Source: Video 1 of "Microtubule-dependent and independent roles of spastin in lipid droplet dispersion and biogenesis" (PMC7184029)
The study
The authors compare mouse cells with and without spastin, a microtubule-severing protein mutated in hereditary spastic paraplegia, and test whether and how it affects lipid droplets, the organelles that store neutral lipids, and their relation to the ER and microtubules.

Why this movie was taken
It is the wild-type (control) half of a pair; the other movie shows spastin knockout cells. Immortalised mouse embryonic fibroblasts (MEFs) were fed oleic acid for 24 h to load them with lipid droplets, then kept overnight in medium without glucose. BODIPY 493/503, a dye for neutral lipids that marks lipid droplets, was added 30 min before imaging and washed away. One panel, one channel, shown in grey (bright = BODIPY). Live spinning disk confocal imaging at 37°C, one frame every 2 s for 2 min (61 frames). No clock or scale bar is printed in the frames, and the scale of the movie is not given.

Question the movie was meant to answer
How do lipid droplets behave over time in wild-type cells after glucose starvation, and where in the cell are they?

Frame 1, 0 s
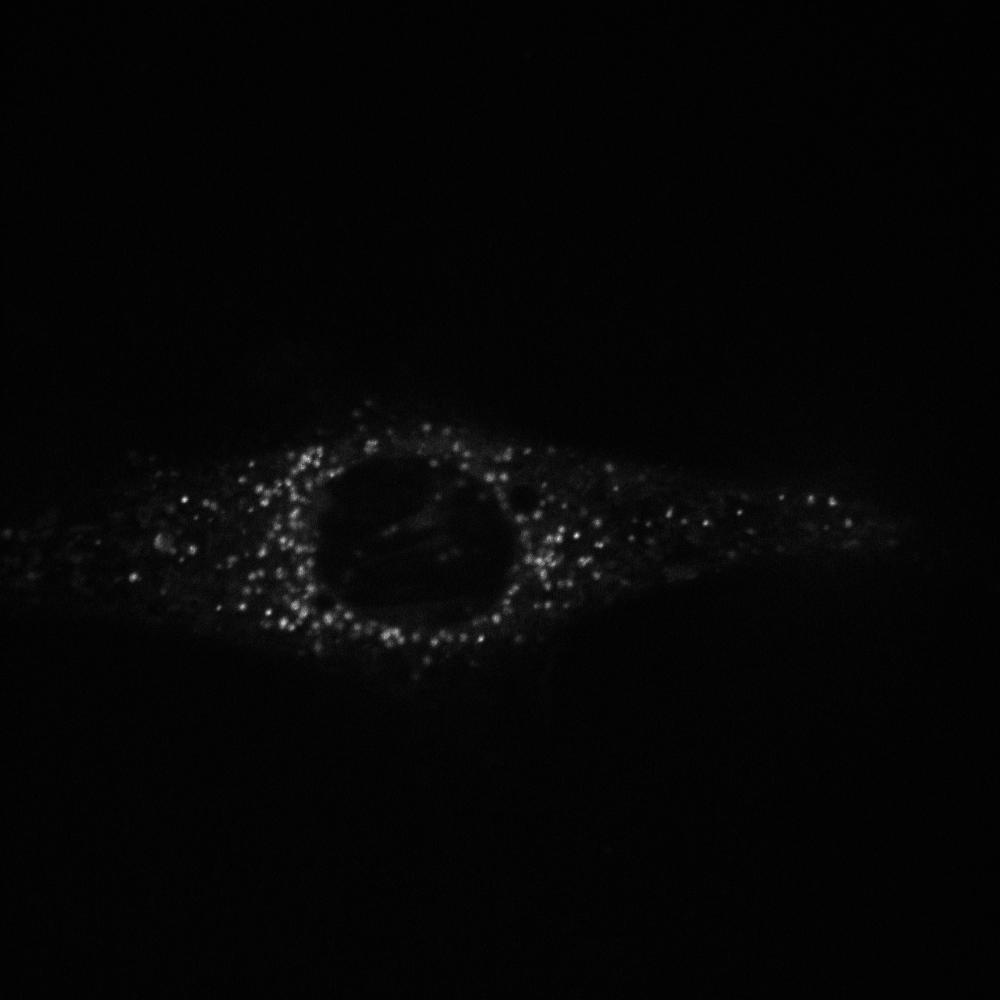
This spindle-shaped fibroblast stores oleic acid as triglyceride in lipid droplets, each a neutral-lipid core within a phospholipid monolayer. Droplets form at the ER and often stay tied to it, while kinesin and dynein can carry them along microtubules. When glucose is missing, cells can release fatty acids from this store for mitochondria to burn; in other starved cells, droplets spread along microtubules, which is thought to bring them closer to mitochondria. Spastin could act on both sides of this system, because it severs microtubules and its longer M1 form inserts into ER and droplet membranes. This wild-type cell provides the baseline for how droplets are placed and moved when spastin is present.

After overnight starvation the cell still holds a large store, split into many small BODIPY-positive droplets. They are densest in a collar around the unlabelled nucleus, some touching in small clusters, but others lie singly along both tapering arms, so the store is perinuclear yet partly dispersed. The faint cytoplasmic haze is probably dye in ER and other membranes, and the weak streaks over the nucleus may be nuclear-envelope folds. One frame cannot tell whether the outlying droplets are travelling, tethered or made locally.

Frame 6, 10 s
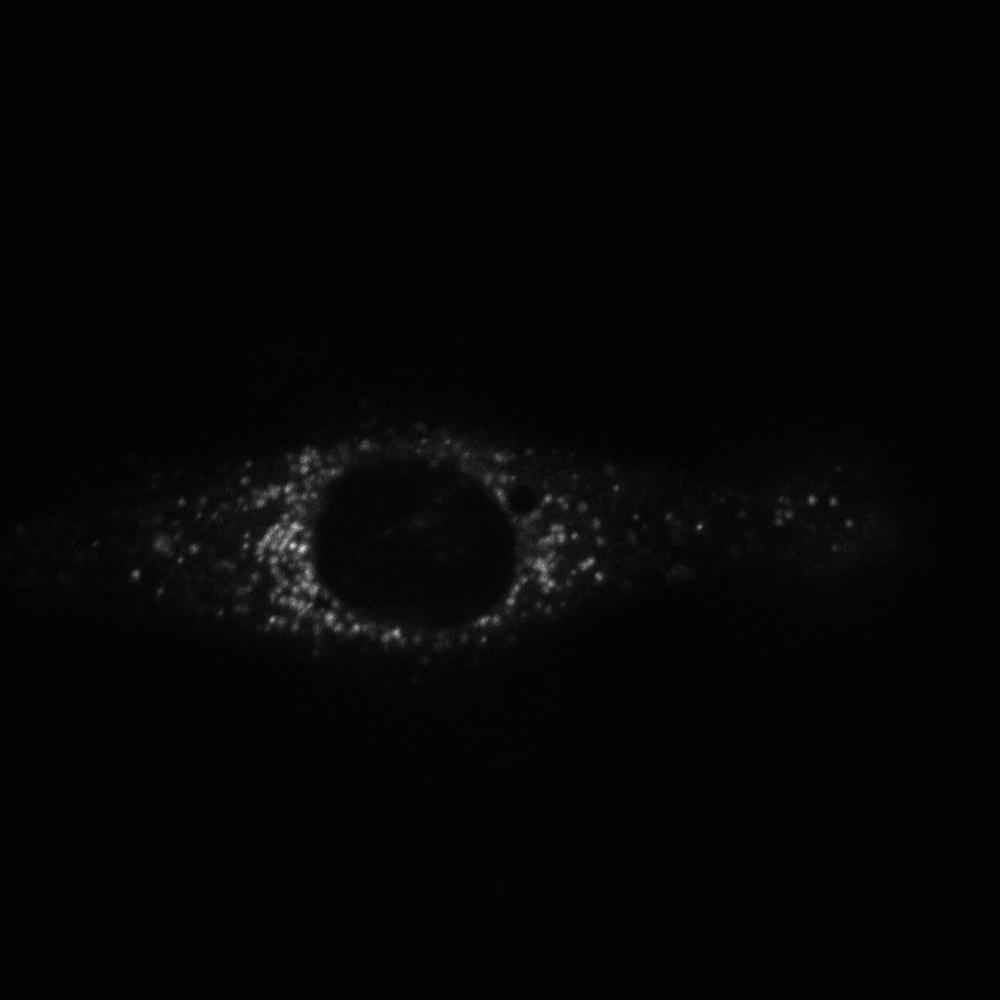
For the first 8 s most droplets stay near where they started. Those along the arms hold their positions, while those in the collar shift by roughly a droplet width and re-sort within their clusters. This fits organelles held by ER contacts and crowding, jostled by thermal motion and perhaps brief motor pulls; no droplet makes a clear long run.

The abrupt change at 10 s is probably a shift of the focal plane, because droplets fade in both arms at once, the streaks over the nucleus almost vanish and a dense group appears on one side of the nucleus within 2 s. It should not be read as droplets rushing inward or being consumed. The new plane suggests that the perinuclear store is stacked in depth, and the lost streaks fit structures at the nuclear surface rather than inside it. The parallel smears in the dense group may be droplets displaced during the exposure, so they do not establish alignment on microtubules.

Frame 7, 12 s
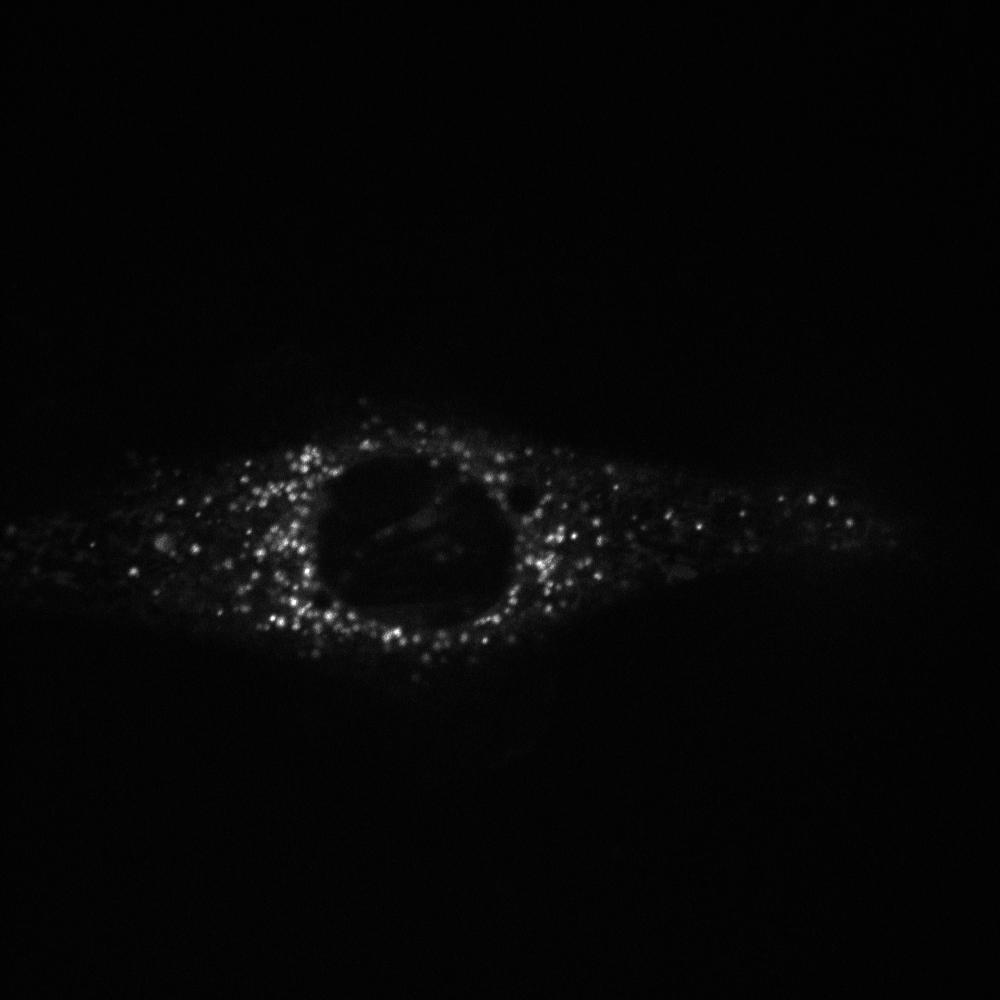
The droplet store is essentially unchanged, and its recovery within one frame supports reading the 10 s change as a brief focal excursion. Droplets in both arms regain their brightness at nearly the same sites, and the streaks over the nucleus return. Lipolysis and refilling, or inward and outward transport, could not plausibly reverse across the whole cell in 2 s.

Beside the nucleus, the dense smeared group gives way to separate round droplets. That favours a crowded layer at another depth, perhaps blurred by movement during the exposure, over droplets drawn out along microtubules. Most outlying droplets have therefore kept their places for 12 s, as expected if ER contacts or the surrounding cytoplasm hold them. Within the collar, the change of plane prevents matching individual droplets, so short motor-driven moves there cannot be excluded. Small round gaps beside the nucleus exclude both dye and droplets and are probably vacuoles or large endosomes.

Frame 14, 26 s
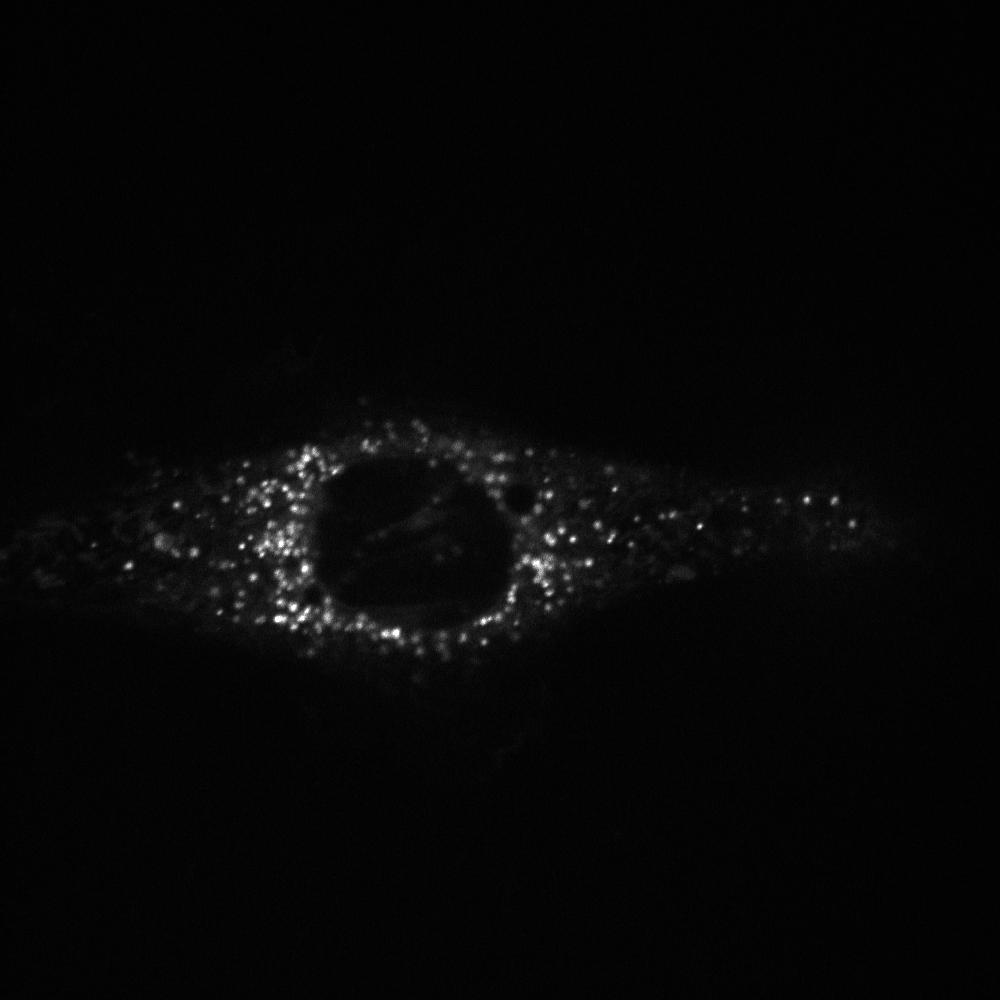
The droplet store keeps its overall layout, but a few droplets now move in ways that jostling alone explains less well. In the arm with the widely spaced outer droplets, a spot midway along elongates by 16 s and resolves into two by 22 s. By 24 s, small droplets form a loose row from there toward the nucleus. Two overlapping droplets drawn apart along a shared microtubule would give this pattern, but microtubules are unlabelled and an ER strand could also line them up; droplet fission is not shown. Closer to the nucleus, another droplet creeps outward by about two droplet widths over 12 s, slow for a sustained kinesin run and closer to tethered or interrupted movement.

In the opposite collar, droplets pack more tightly into a group against the nucleus. They remain distinguishable, so this is clustering without evidence of fusion. The outermost droplets barely move, so mobility is local and selective.

BODIPY signal has also climbed steadily since 0 s, by more than half in the collar and about a fifth in the arms. The haze rises with the droplets, so this probably reflects dye still loading, steadier illumination or slow focus drift rather than newly stored lipid.

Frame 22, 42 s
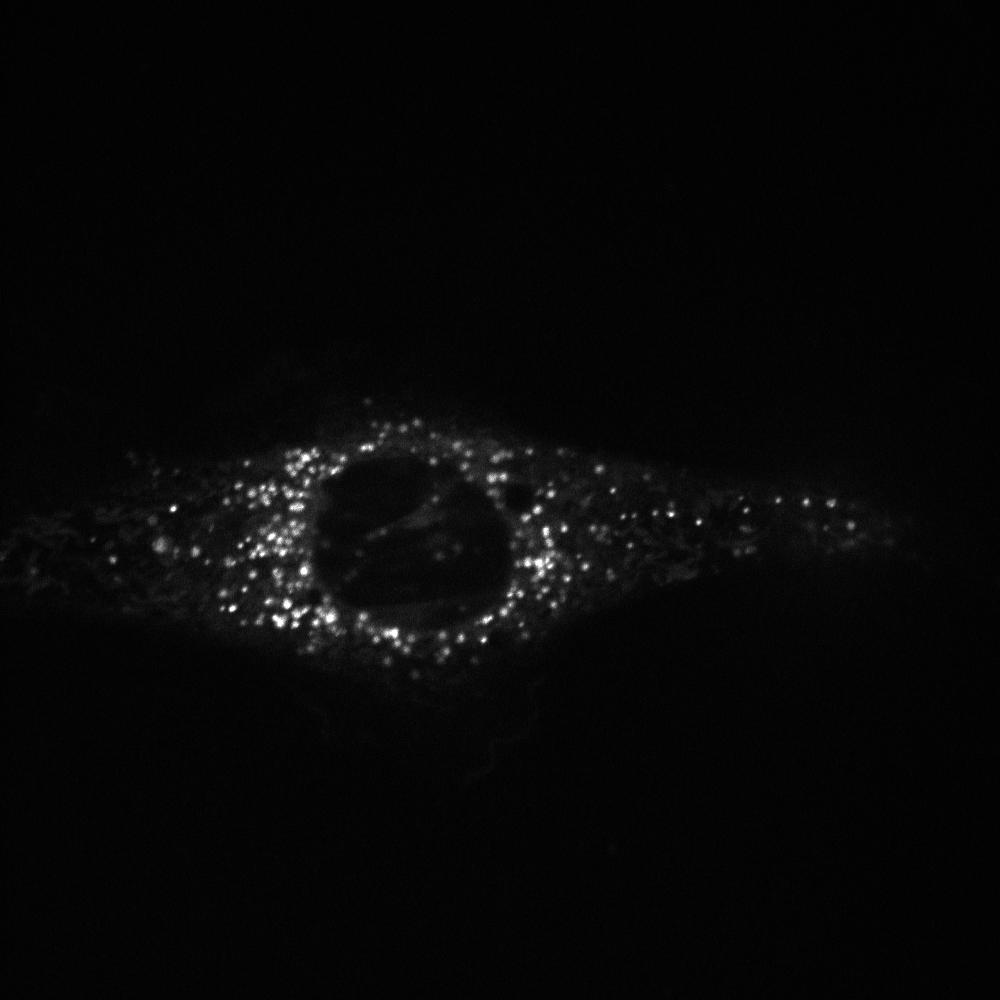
Most of the store stays put while a few droplets move, which fits anchored droplets released or pulled one at a time. In the arm opposite the row, a bright outlying droplet barely moves until about 32 s, then shifts outward by roughly two droplet widths by 42 s, while its neighbours move much less. That pause-then-move behaviour suggests a short kinesin-driven step along a microtubule, though a sliding ER tether could also carry it.

The row in the other arm persists, which favours a lasting linear support over chance alignment, and the outermost droplets beyond it still hardly move. Two bright droplets nearer the nucleus fade from the plane; with the focus drifting slightly, this cannot be read as lipolysis.

In the collar, droplets in the group against the nucleus re-sort into short, changing files yet stay separate, so there is still no sign of fusion. Faint strands now clearer in both arms are probably ER or mitochondria weakly stained by BODIPY.

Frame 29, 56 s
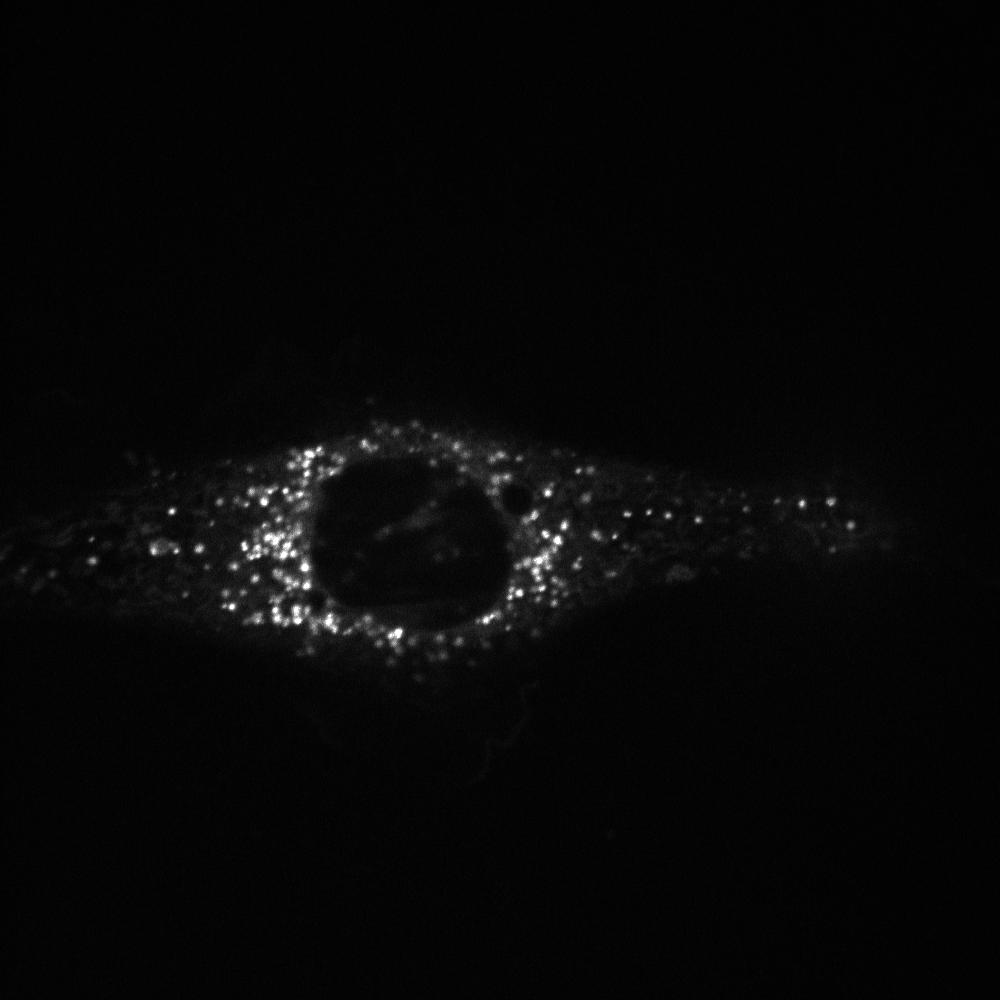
The store remains largely anchored, but one outlying droplet makes the clearest directed move so far. In the arm opposite the row, it holds its place until about 48 s, then moves steadily outward by two to three droplet widths by 56 s while nearby droplets move much less. It is probably the droplet that advanced earlier, so repeated pauses and steps now favour intermittent kinesin pulling on a microtubule over jostling, although an extending ER strand could still carry it.

In the other arm, the row survives as its inner droplets shift into more even spacing. That fits sliding or hopping along a shared support, while the outermost droplets barely move.

In the collar, loose oblique files around 44–48 s give way to a compact cluster against the nucleus, and droplets below it curve around an unlabelled gap. Neighbours can evidently regroup within seconds without clear fusion. Some of the final compaction may reflect a focus shift, because the streaks over the nucleus fade as the nearby vacuole sharpens.

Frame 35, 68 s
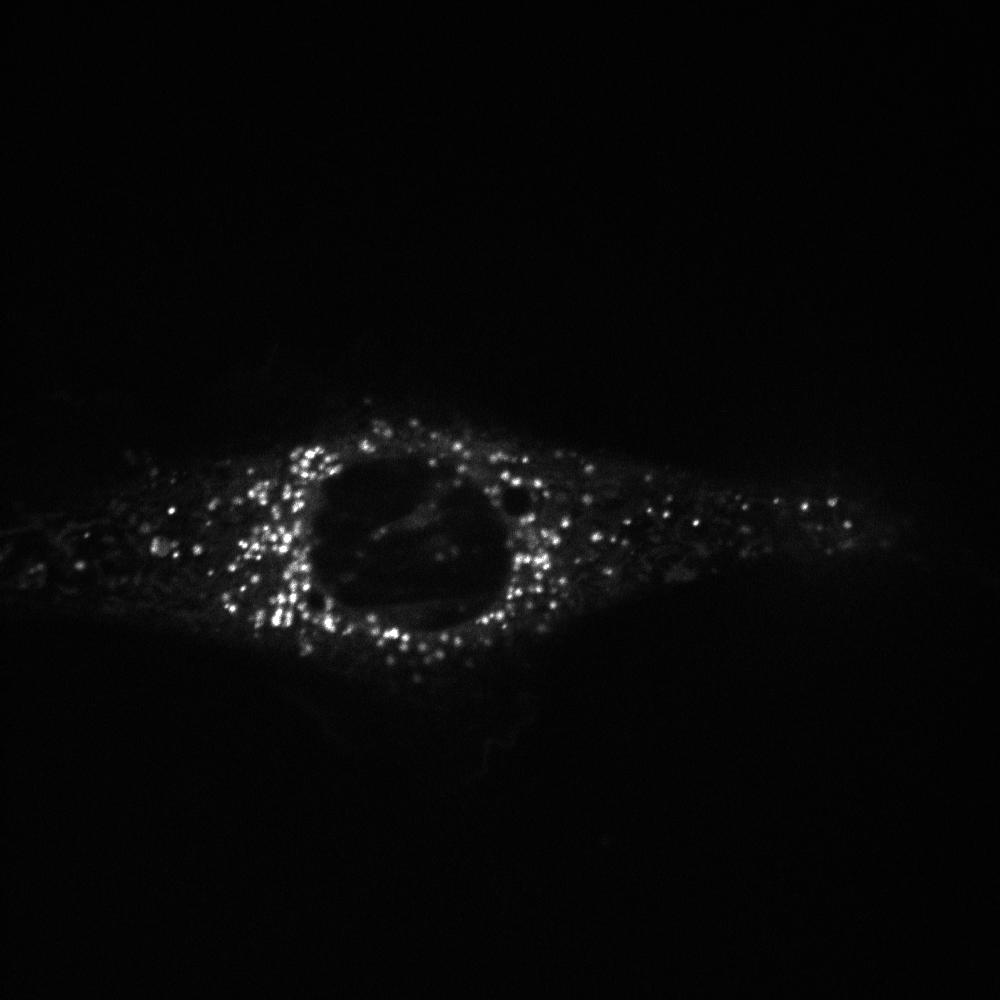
The outlying droplet that advanced earlier finishes its run. It covers about one and a half more droplet widths by 60 s, then nearly stalls and is about two widths farther out by 68 s, while the bright droplet nearby holds its site. It now lies roughly nine droplet widths from where it began. A motor run ending, or a tether taking up the load, would give this stop-and-go movement.

In the opposite arm, the three outer droplets of the row stay nearly fixed, but the innermost slips sideways by about a droplet width between 62 and 66 s. Membership of the row is therefore loose. The droplet may have detached, or an ER strand or microtubule may have bent locally; neither is visible.

The compact cluster against the nucleus opens into distinguishable droplets by 62 s, so it was reversible crowding rather than fusion. Around the small vacuole, droplets close in by 62–64 s, then appear as short parallel bars at 68 s. The bars may be neighbours overlapping or droplets displaced during exposure, since a brief focal shift at 66 s dims both arms and the nuclear streaks; they do not show microtubule alignment. The overall rise in BODIPY signal has levelled off by about 60 s, without any matching change in droplet layout.

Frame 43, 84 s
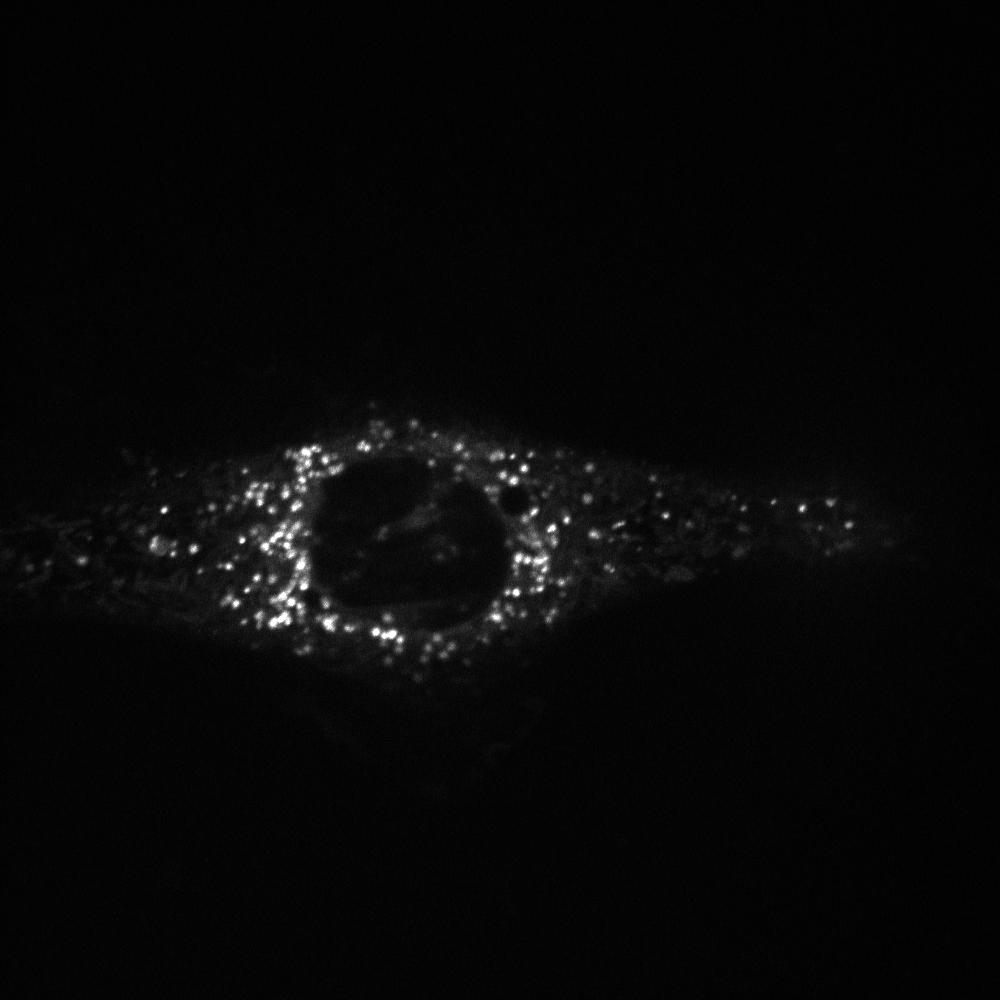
The droplets beside the nucleus keep changing neighbours while the store as a whole stays put. The short parallel bars persist at 70 s and then merge into an oblique group by 74–76 s, so they were more likely close-packed droplets than movement during a single exposure. By 82–84 s, droplets form a curved, nearly continuous file along the nuclear flank, and the cluster above also opens into oblique files. Microtubules or perinuclear ER could guide such files, but crowding in a narrow space would also do it, and overlap in depth could make the file look continuous without fusion.

In the nearby arm, the droplet that ran outward earlier now reverses. It slips outward by about one and a half droplet widths between 70 and 78 s, then comes back by about two widths by 84 s. Opposing kinesin and dynein pulls or the recoil of a stretched ER tether would both give this excursion. Its bright neighbour nearer the nucleus drifts outward by only about one droplet width in 16 s, slow for a kinesin run and better fitting a loaded or tethered droplet.

In the opposite arm, inner members of the row dim or disappear from the plane while the outermost droplets hold their places. This weakens my earlier case for a lasting linear support, and the dimming cannot be read as lipolysis.

